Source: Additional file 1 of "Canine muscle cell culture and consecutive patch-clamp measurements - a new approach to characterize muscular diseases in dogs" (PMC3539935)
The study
The authors take small skeletal muscle biopsies from healthy client-owned dogs of various ages and breeds, keep them at 4°C to mimic shipping, and set up primary cultures from the muscle satellite cells, to test whether such cultures can be used for functional work.

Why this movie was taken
It documents live cells in a culture switched to differentiation conditions (low horse serum plus insulin, no growth factors), in which myoblasts can fuse into multinucleated myotubes. Fibroblasts can also be present. It was filmed with an ocular camera on a microscope. No stain or fluorescent marker is mentioned for the filming; the yellow-brown tone is not described as a marker. No stimulus is mentioned. Single panel. The donor dog, culture day, magnification, scale and frame interval are not stated, and the frames carry no clock or labels. The paper does not point out which cell in the field is the myotube.

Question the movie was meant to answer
Do unstimulated cells in the differentiated culture show any activity over time, and if so, which cells and in what pattern?

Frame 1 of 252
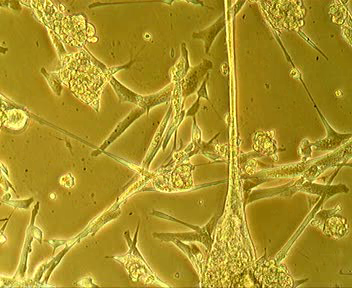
This culture grew from satellite cells, the stem cells of canine skeletal muscle. Once growth factors are withdrawn, their myoblast progeny can leave the cell cycle, align and fuse into multinucleated myotubes, while any fibroblasts stay single. In other muscle cultures, maturing myotubes assemble sarcomeres and couple their membrane to calcium release from the sarcoplasmic reticulum. A spontaneous action potential or internal calcium release can then make them twitch without a nerve. Filming with no stimulus asks whether any cells here have reached that stage, and whether they act alone or together.

The cells are at mixed stages and sparsely spread. Short spindle-shaped and branched cells, which could be myoblasts or fibroblasts, lie among long, thick cells that cross or touch one another, the best candidates for myotubes. The most striking is a straight cable that widens into a broad granular mass; its straightness suggests it is under tension between attachments, though it could be a bundle of cells. Rounded, granular clumps are probably aggregated or stressed and dying cells. Unstained optical contrast shows outlines but not clear nuclei or striations, so fusion and sarcomeres remain unproven. A single frame cannot reveal contraction; shortening followed by relaxation, or pulling on neighbours, would be the evidence.

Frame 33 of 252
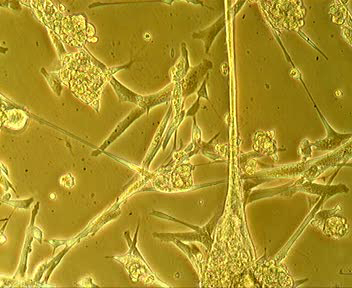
The candidate myotubes stay at rest through this interval. The straight cable keeps its width and line, its granular mass does not draw in, and the thick cells crossing beside it keep their length and contacts. Neighbours joined to them are not tugged, and the rounded clumps neither spread nor detach. The faint differences in granular texture are no larger than the video's compression noise, so they are not evidence of activity.

This fits muscle cells whose contractile machinery is relaxed, with resting calcium probably too low to let myosin pull on actin. It does not show that they are unable to contract: they could be immature, or mature but between spontaneous discharges, and a very brief twitch could have been missed. Any tension in the cable would be steady, held by adhesion and the cytoskeleton rather than by twitching. With the frame interval unknown, the length of this quiet spell cannot be stated, but it provides a resting baseline for judging later movement.

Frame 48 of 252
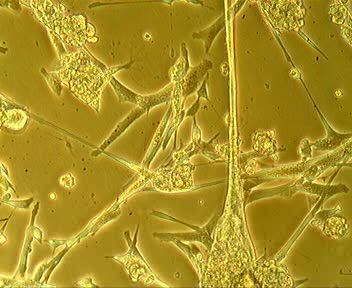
The culture stays quiet, with no visible twitch in any candidate myotube. The straight cable and its granular mass hold their outline, and the thick cells crossing beside it keep their spacing and contacts. The thin processes joined to them neither slacken nor get pulled, although they should give away even a small shortening. The slight changes in granular texture still do not exceed the compression flicker.

The longer quiet spell makes rapid, regular twitching less likely here, but not infrequent or very brief contractions. The single cells do not crawl or extend processes either. Since living myoblasts and fibroblasts usually migrate over tens of minutes to hours, the interval is probably short, so this stillness says little about whether they are alive. The cells' steady shapes are probably held by adhesion and cytoskeletal tension.

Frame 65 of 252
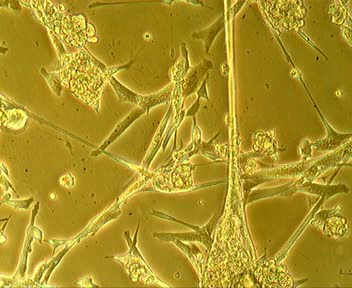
The cable gives its first sign of activity at the very end of this interval, after resting through frame 64. Its shaft shifts slightly toward the two rounded bodies on its flank, most in its upper half and by roughly an eighth of its width, and begins to crowd the upper body. The shaft's base and the granular mass do not move yet, so the movement probably starts in the upper shaft or beyond the field, where the cable continues. If this is a myotube, released calcium may be letting myosin start to pull on actin there.

A clump of rounded cells at the edge of the field, across the open space from the shaft, shifts obliquely toward the cable at the same moment. Most other cells, including the slender process strung across that space, stay still, so this is not stage drift. The clump could be pulled through a connection outside the field, or contain muscle that fires with the cable. One small step does not yet separate contraction from passive slippage; a return to the resting position would favour a twitch.

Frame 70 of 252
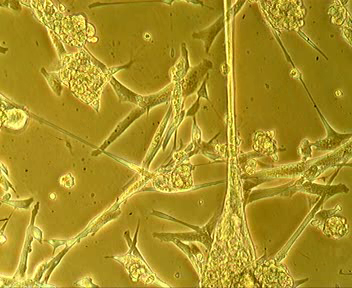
The cable's activity grows into what is probably a full contraction. After holding its first small shift through frame 68, the shaft moves further toward the two rounded bodies at frame 69, by about a third of its width in all, and overlaps both. Its middle moves most and its slight bend partly flattens. The granular mass is now drawn along the cable's axis toward the shaft. This fits a slack strand pulled straight by rising tension, with the end at the mass giving a little: calcium release letting myosin pull on actin is the likeliest cause, though neither was measured. Relaxation has not been seen.

Other cells move in step, by smaller amounts. The clump at the field's edge shifts further toward the cable, and at frame 69 a bright rounded cell at the opposite edge moves outward, away from it. The oblique process running to the base of the mass is tugged faintly toward the cable. The strung process and most clumps stay still, so neither stage drift nor a focus change explains this. A tug from the cable could explain the process, but not easily a cell moving away from it; that cell may be pulled from outside the field by other active muscle.

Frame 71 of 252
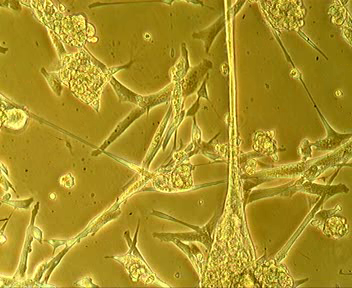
The cable relaxes, completing most of a probable twitch. In one frame its shaft slides back off both rounded bodies, which stay in place, and recovers nearly all of its resting line and gentle bend. The granular mass slides back toward its starting position but does not quite reach it.

Force that rises and falls along the same path favours active contraction over passive slippage. Calcium is probably being pumped back into the sarcoplasmic reticulum, so myosin releases actin and the elastic strand recoils. The two cells at the opposite edges of the field do not return with it: the clump and the bright rounded cell keep most of their displacement, and the oblique process near the mass is still pulled. They may relax more slowly, either because they carry their own slower contraction or because they are held by soft connections that creep back. The strung process and most clumps remain still.

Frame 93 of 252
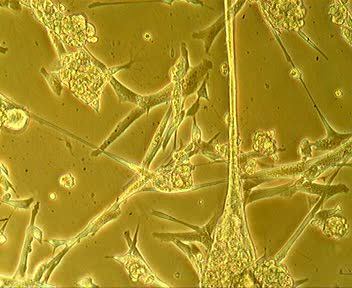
The cable settles back to rest, and the contraction it probably made does not repeat. The small offset left in its shaft and granular mass after the return fades during this interval, and its gentle bend and the clearance of both rounded bodies are those of the resting cable. Most of the recovery was abrupt and the remainder slow, as expected if myosin lets go first and stretched adhesions and cytoskeleton creep back afterwards.

The clump and the bright rounded cell at opposite edges of the field hold their displaced positions until about frame 80, then ease back most of the way, and the oblique process near the mass follows a similar course. Their movement therefore outlasts the cable's visible pull. That weakens the idea of a rigid link to the shaft, and leaves slow elastic recoil or a separate, slower contraction in cells outside the field. One event with a stable hold afterwards fits a single spontaneous twitch better than ongoing slippage or sustained contracture.

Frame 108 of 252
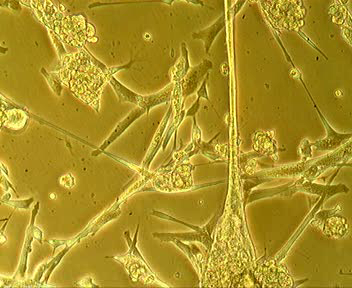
The cable is still at rest, and no second contraction is visible. Its shaft keeps the same gentle bend and stays clear of both rounded bodies on its flank, while its neck and granular mass hold their outline. The thick cells meeting the cable and the oblique process running toward the base of the mass are not pulled, so no new force seems to be passing through these contacts.

The steady position supports full relaxation rather than slow creep or a lingering contracture: calcium is probably back at resting levels, with adhesions and passive elasticity setting the cable's shape. The silence does not mean the cell is exhausted. No movement was noted for a longer stretch before the first event than has passed since, so a low, irregular discharge rate would fit just as well. A single event cannot establish a rhythm, and a twitch lasting only a frame or two could be missed.

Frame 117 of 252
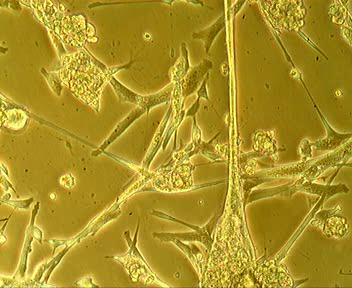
The culture does not visibly change: the cable stays relaxed and no other candidate myotube contracts. Its shaft keeps its gentle bend and its distance from the two rounded bodies on its flank. The process strung across the open space, with its rounded body partway along, stays taut and straight, so the thick cell at its base is not pulling on it either. The cells that shifted with the first event are also back at rest.

About 52 frames have passed since the first event began, still fewer than the 64 quiet frames before it, so the silence does not yet point to fatigue or damage. A muscle cell that rarely reaches the threshold for a spontaneous discharge or calcium release would behave this way. The moving cells at the field's edges have not moved alone in this quiet, which ties their movement to the cable's event rather than to an independent rhythm of their own.

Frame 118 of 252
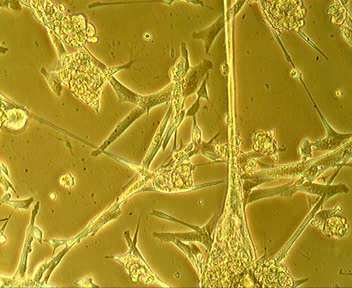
The cable is active again, probably starting a second spontaneous contraction. Within one frame its shaft moves toward the two rounded bodies on its flank by about a quarter of its width, crowding the upper one and covering more of the lower, while its gentle bend partly flattens. The granular mass has hardly followed. The first event also began in the shaft with the mass still in place, so force probably rises in the upper shaft, or beyond it, before it reaches the mass.

The bodies, the strung process and most thick cells stay put, so the shaft itself moves rather than the stage or the focus. The clump at the field's edge shifts toward the cable in the same frame, as it did at the first onset, and the bright rounded cell at the opposite edge just begins to move outward. Renewed movement along the same path, 53 frames after the first onset, strengthens the case for a recurrent, excitable muscle cell. Activity or tension is shared with other cells, although the link between them is not visible. Relaxation is not yet seen, and two events cannot establish a rhythm.

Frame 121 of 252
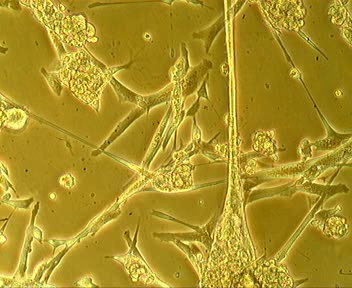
The cable's shaft relaxes almost fully while the granular mass is still drawn toward it. The shaft slides back off the two rounded bodies at frame 119, its gentle bend returns, and only a small offset remains. In the same frame the mass moves along the axis toward the shaft and then stays there. The shaft may have let go while tension, or a slower contraction, persists in the mass and neck; the true peak may also have fallen between recorded frames, since the cable holds this pose unchanged afterwards.

The quick return of the shaft fits myosin releasing actin as calcium is pumped back into the sarcoplasmic reticulum, followed by elastic recoil. Relaxation of the whole structure is not complete.

The clump at the field's edge and the bright rounded cell at the opposite edge reach a larger displacement and hold it, and the oblique process is again tugged. The repeat shows that their movement is coupled to the cable's twitch. In rat myotube cultures without nerves, separate myotubes can fire together through electrical coupling, perhaps from incomplete fusion [PMC5095645]; here a purely mechanical link remains possible.

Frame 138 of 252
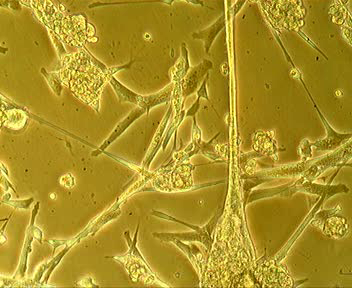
The cable completes its second probable twitch during this interval and is at rest again by its end. The granular mass stays drawn toward the shaft through frame 128, steps most of the way back at 129, and the last trace of offset in the shaft is gone by 138. The clump and the bright rounded cell at opposite edges of the field return with the same step, and the tugged oblique process recovers a little later.

The absence of an aftercontraction suggests that each discharge ends by itself, with calcium probably returned to low levels and elasticity restoring the resting shape. Returning to the same shape twice also suggests that the cable's anchorage survives the pull. The shared return strengthens the link between the cable and the moving cells, whether through tension or common activity.

Only about 20 frames have passed since the second event began, less than half the 53 between the first two, so quiet now is expected whether firing is regular or random. A third twitch near frame 171 would favour a pacemaker-like rhythm; one much earlier or later would favour irregular discharge.

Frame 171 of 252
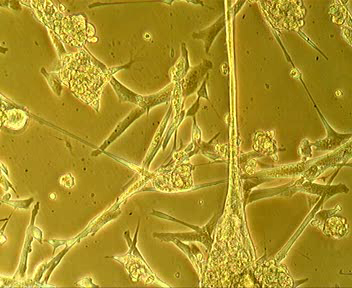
The cable stays relaxed, and no third twitch appears. Its shaft keeps the resting bend and stays clear of both rounded bodies on its flank, its granular mass holds still, and the cells at the field's edges that moved with the earlier twitches are quiet too. No frame in this stretch shows even the small first step that opened the first event.

About 53 frames have now passed since the second event began, equal to the interval between the first two. A regular rhythm would make the next twitch due just now, so its absence is only a first hint against a strict pacemaker: a loose rhythm could be running slightly late. The silence is still shorter than the 64 frames before the first twitch, so it does not point to fatigue. Resting calcium is probably low and the membrane or calcium stores below threshold.

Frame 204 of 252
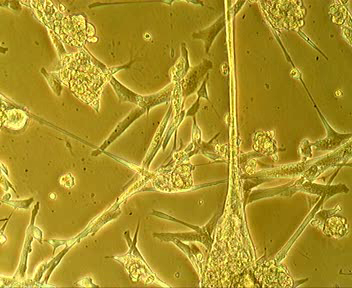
The cable remains relaxed, and neither it nor any other candidate myotube visibly contracts. Its shaft keeps the resting bend and stays clear of both rounded bodies on its flank, the granular mass is still, and the cells at the field's edges that moved with earlier twitches stay in place.

About 86 frames have passed since the second twitch began, now longer than both the 53 between the first two onsets and the 64 before the first. No frame in between shows a displacement, so a twitch of the earlier kind was not simply overlooked, although one falling between recorded frames would leave no trace. This argues against a steady pacemaker and for rare, irregular discharge, probably when membrane voltage or calcium release happens to reach threshold. Declining excitability is also possible, but two events cannot separate it from chance. The unchanged resting shape gives no sign of contracture or lost anchorage.

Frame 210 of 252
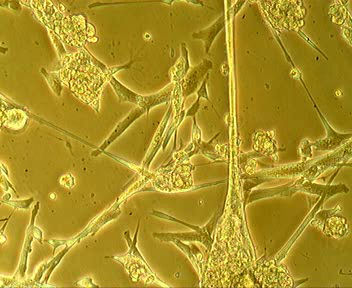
The cable becomes active again, probably at the start of a third spontaneous contraction. At frame 205 its shaft shifts slightly toward the two rounded bodies on its flank, most in its upper half and by less than a tenth of its width, and holds there through frame 210. The granular mass and the lower shaft do not move. The clump at the field's edge takes a small step toward the cable in the same frame, while the bright rounded cell at the opposite edge stays still.

This repeats the opening of the first event: a small pull in the upper shaft shared with the edge clump, before the mass is engaged. It may be a weak early rise of force, as calcium begins to reach the contractile filaments, or a pull from the part of the cable beyond the field. The pose is held so exactly that the recording may have repeated camera frames, so the length of this step is uncertain. It begins about 87 frames after the second onset, against 53 between the first two, which favours irregular discharge and weakens the idea of declining excitability.

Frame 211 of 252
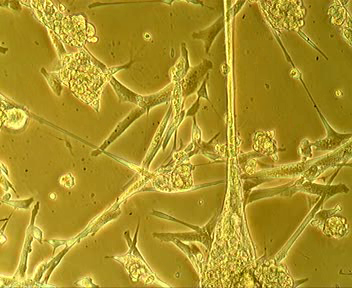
The cable's third probable contraction reaches full strength. In one frame its shaft, already slightly displaced, moves on toward the two rounded bodies on its flank by about a third of its width in all, overlapping the upper and much of the lower, while its gentle bend partly flattens. The granular mass is drawn along the axis toward the shaft, the furthest it has moved in any event so far. This fits released calcium letting myosin pull a slack strand straight, and the mass's movement shows that the strand also shortens slightly, because that end yields.

The clump at the field's edge moves further toward the cable, the bright rounded cell at the opposite edge moves outward, and the oblique process near the mass is tugged. The two bodies, the strung process and most clumps stay put, so this is not stage drift. The same cells have now moved with all three events, so coupling to the cable is firm, while its nature, mechanical or electrical, is not. Relaxation is not yet visible, and the unequal onset intervals, 53 and 87 frames, still favour irregular discharge over a strict rhythm.

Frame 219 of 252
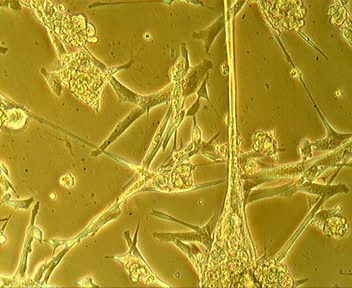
The cable is partway through relaxing from its third probable twitch. The shaft holds near its full displacement through about frame 214, then slides back in steps, and by frame 219 about a quarter of its shift remains. The granular mass lags behind: it stays drawn in through 218 and has only begun to return. Both rounded bodies on the flank are becoming clear again and the gentle bend is returning.

The slower return than rise fits rapid calcium release followed by slower pumping back into the sarcoplasmic reticulum, with elastic recoil restoring the shape as myosin lets go. A mass that relaxes after the shaft was also seen in the second event, so tension probably leaves the two parts at different speeds. Repeated departures along the same path make passive slippage unlikely.

The clump and the bright rounded cell at opposite edges of the field are still fully displaced, and the oblique process is still pulled, while the strung process and most clumps stay still. Their delayed return again suggests either soft, slowly recoiling links or slower contraction of their own.

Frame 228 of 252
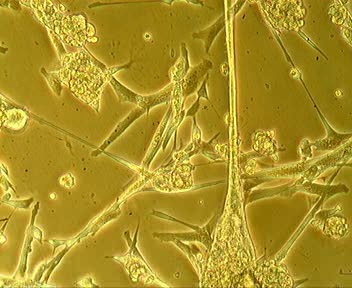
The cable finishes most of its relaxation from the third probable twitch. The shaft recovers its last visible offset by about frame 224, with both rounded bodies on its flank clear and the resting bend restored. The granular mass slides back as well, though a small displacement toward the shaft is left at the end, probably slow elastic creep rather than active force.

The clump and the bright rounded cell at opposite edges of the field start back at frame 220 and have recovered most of the way by 224, and the tugged oblique process follows more slowly. So the cable leads and these cells lag, as in the first event.

No second pull follows, which suggests isolated twitches rather than bursts, probably because each calcium release ends by itself and the store or membrane must recover before the next. Only about 23 frames have passed since the third event began, well short of either earlier interval, so this quiet says nothing about rhythm.

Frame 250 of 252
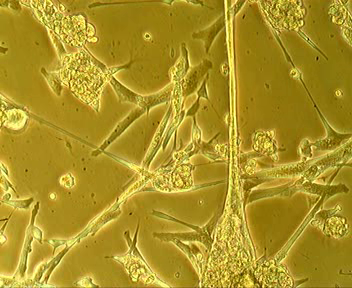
The cable remains relaxed almost to the end of the movie, and no other candidate myotube contracts. Its shaft keeps its resting bend, both rounded bodies on its flank stay clear, and the last small offsets of the granular mass, the edge clump and the oblique process fade slowly. That tail, long after the shaft has let go, fits passive viscoelastic recovery of cells and their adhesions. About 45 frames have passed since the third event began, fewer than either earlier interval, so this quiet does not bear on rhythm.

Across the movie, unstimulated activity appears as three brief, reversible contractions, largest in the cable, with smaller movements in step in a few separate cells and none visible in most of the field. The simplest explanation is a myotube, or a bundle of them, mature enough to release calcium and contract by itself. The cells that move with it are either pulled or firing together; the silent ones may be immature, non-muscle or below threshold. Calcium and voltage were not measured, so the trigger remains inferred.

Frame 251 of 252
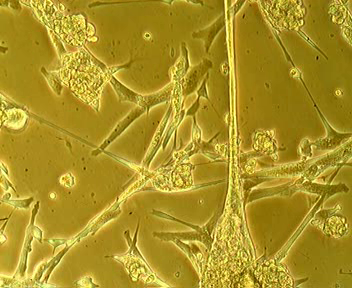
The cable is still relaxed, and no candidate myotube contracts in this one-frame step. Its shaft and neck hold their resting line, and both rounded bodies on its flank stay clear. The whole field, including cells that never moved before, shifts together by a tiny amount along one direction and its texture is redrawn. A shift shared by everything comes from the recording, not from the cells.

No new twitch has begun about 46 frames after the third started. Calcium in the cable is probably still at its resting level, with elasticity and adhesion setting its shape. The quiet is shorter than either earlier interval, so it adds nothing about rhythm, and the silent cells could still be immature, non-muscle or simply below threshold.

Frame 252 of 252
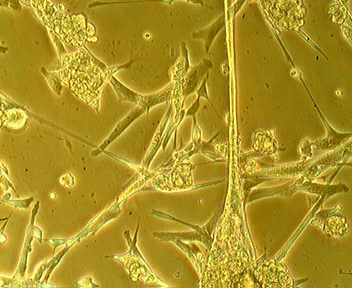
The culture ends at rest: the cable keeps its gentle bend and stays clear of the rounded bodies on its flank, so no fourth twitch begins in this last step. The process strung across the open space stays straight, and the edge clump, the opposite rounded cell and the large angular clump keep their positions relative to the rest of the field. These cells are not visibly generating or receiving new force.

The movie closes about 47 frames after the third event began, sooner than either earlier interval of 53 and 87 frames, so a fourth twitch was not yet due. Its answer is that unstimulated activity occurs as three brief, reversible contractions centred on one probable myotube or bundle. A few separate cells move in step with it, while most stay still. Intermittent calcium release driving myosin remains the likeliest cause, but neither calcium nor voltage was measured. Stillness cannot tell a silent muscle cell from an immature or non-muscle one, and shared movement cannot tell a tug from joint firing.

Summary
Satellite-cell progeny deprived of growth factors can fuse into myotubes, and cultured myotubes can fire and contract without a nerve [PMC5095645]. Here, one long cable widening into a granular mass, probably a myotube or bundle of them, most likely does that. It rests through frame 64, then twitches three times. The first starts at frame 65 with a small shift of the upper shaft, peaks at 69–70 and is almost reversed at 71. The second starts at 118; the shaft is nearly back at 119, but the mass stays drawn in through 128. The third starts with a small step at 205, peaks at 211–214 and relaxes in steps until about 224. At the peaks of the first and third the shaft shifts by about a third of its width; each time its slight bend partly flattens, the mass is drawn toward the shaft, and the resting shape then returns. Force followed by elastic recoil explains this better than slippage. A few separate cells move in step by smaller amounts; most do not move. No fusion, migration or detachment is visible. The frame interval is unknown and some frames are exact repeats, so frame counts are only a rough clock.

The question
The movie largely answers this. Unstimulated activity is clear: the cable moves and returns three times while most of the field stays still, ruling out stage drift. It is not strictly confined to the cable. A clump at the field's edge shifts toward the cable from the start of each event. A bright rounded cell at the opposite edge moves away from it, nearer the peak, and a process near the mass is tugged. After the first and third events these return later than the shaft. Onsets are 53 and 87 frames apart, and no recorded frame between the second and third shows a twitch, so the pattern looks irregular, though three events are few. Contraction is the likeliest cause, but calcium, voltage and sarcomeres were not seen. Silent cells may be non-muscle, immature or below threshold.

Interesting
1. The shaft moves first and the mass follows, most clearly in the second event, where the mass stays drawn in after the shaft has returned. Force may start in the upper shaft or beyond the field and reach the mass late. Fairly sure of the order, unsure of the cause. Fast calcium imaging along the cable would show where release begins; a skeletal myosin inhibitor such as N-benzyl-p-toluenesulfonamide should abolish the movement.

2. Cells at opposite edges of the field move with all three twitches, and one moves away from the cable, which a simple tug does not easily explain. They may be joined to active muscle outside the field. Separate myotubes fire together in rat cultures, probably through electrical coupling [PMC5095645]. Sure of the shared timing, unsure of the link. A wider view with a calcium dye, a gap-junction blocker, and cutting the cable would separate joint firing from mechanical pull.

3. Two unequal intervals favour irregular discharge over a steady pacemaker. Low confidence with three events. Longer timed recordings with a calcium dye would reveal hidden discharges; tetrodotoxin would show whether sodium-channel action potentials are needed, and a ryanodine-receptor blocker whether store release is.

